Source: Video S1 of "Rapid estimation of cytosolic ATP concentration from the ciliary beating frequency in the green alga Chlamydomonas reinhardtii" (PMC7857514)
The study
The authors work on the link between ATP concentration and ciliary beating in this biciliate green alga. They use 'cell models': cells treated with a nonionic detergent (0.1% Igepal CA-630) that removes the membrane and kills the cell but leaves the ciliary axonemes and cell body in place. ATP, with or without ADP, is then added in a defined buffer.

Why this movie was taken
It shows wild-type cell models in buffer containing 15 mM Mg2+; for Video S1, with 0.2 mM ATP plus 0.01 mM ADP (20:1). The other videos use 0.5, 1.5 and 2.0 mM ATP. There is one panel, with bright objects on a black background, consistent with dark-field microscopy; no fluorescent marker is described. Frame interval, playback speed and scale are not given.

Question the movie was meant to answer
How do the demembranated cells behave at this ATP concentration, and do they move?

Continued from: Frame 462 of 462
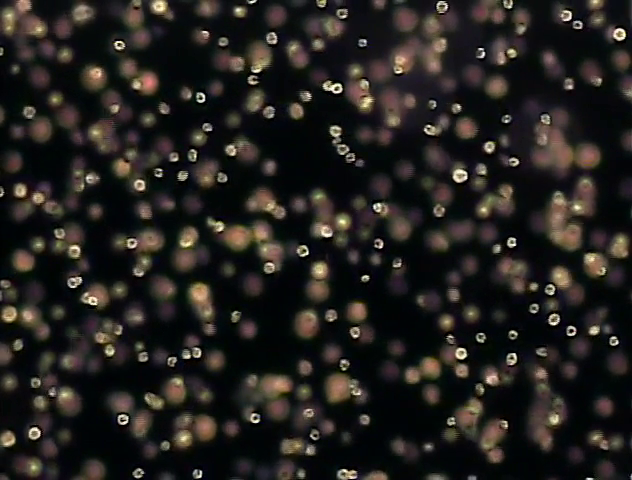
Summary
Detergent-extracted *Chlamydomonas* lack a membrane and their own metabolism, so added MgATP must drive axonemal dyneins. Sliding of the doublets becomes ciliary bending, which can propel the dead body. Only frame numbers give time here. Several hundred intact bodies were present at frame 1, and by frame 30 some travelled independently and at least one had completed a small loop. Looping then runs through the whole movie: about two in five of the longer-tracked movers turn steadily one way, typically once every 40–50 frames on a path somewhat under one body diameter wide. Each keeps its own sense, and both senses are about equally common. Many meetings and partings of close neighbours are probably phases of these loops.

Sharp bodies also share a slow drift of about three diameters between frames 1 and 462, probably flow, because strongly blurred bodies, perhaps attached to glass, scarcely shift. Swimmers move several times faster than this drift, on unrelated headings. Neither their speeds nor their loop periods show a clear decline, so ATP probably did not run out.

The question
The movie answers partly. Many cell models move and many others do not: the movers travel, curve and above all circle, so net travel is small, while the rest drift slowly or stay fixed. Frames 30, 51 and 97 show independent headings and loops; 327, 383 and 462 show that movement persists. Powered ciliary beating is the best explanation, because shared drift cannot give neighbours unrelated headings or turn single bodies steadily in opposite senses. The cilia are not resolved, so beating is inferred. The fastest bodies in the paper's other three movies move more per frame, in increasing order of file number, which fits this one being the lowest dose if frame rates match. If this is Video S1, 0.2 mM ATP with 0.01 mM ADP supports motility in a subset. Without a time scale or an ATP-free control, speed, beat frequency and ATP dependence remain unmeasured.

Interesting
1. Many models circle with a fixed sense (clearest on following single bodies across frames 1–462). One cilium may be lost or the two may pull unequally; a helix seen end-on would look similar. Shearing off one cilium increases rotating cells (PMC9695637), and one-ciliated uni1 models rotate (PMC12053360). Both senses would be expected if the models face either way. I am sure of the turning, unsure of its cause. Counting cilia on each circling body, and testing calcium levels and mutants in cis–trans balance, would separate these.

2. Neighbours sharing one buffer differ sharply: some swim, others only drift (clearest comparing frames 1, 208 and 462). Extraction may have damaged or detached some cilia, rather than ATP being limiting. I am confident of the difference, not the cause. Counting cilia on each tracked body and raising ATP would separate these explanations.

3. Most close encounters end without any avoidance response. Near the bottom left (frames 161–256), one of three crowded bodies slid past two others and back, so circling and stacking in depth explain much of the apparent sticking; tangled cilia remain possible. My confidence is moderate for the circling, low for any real contact. Three-dimensional tracking, with vanadate to stop dynein, would test it.

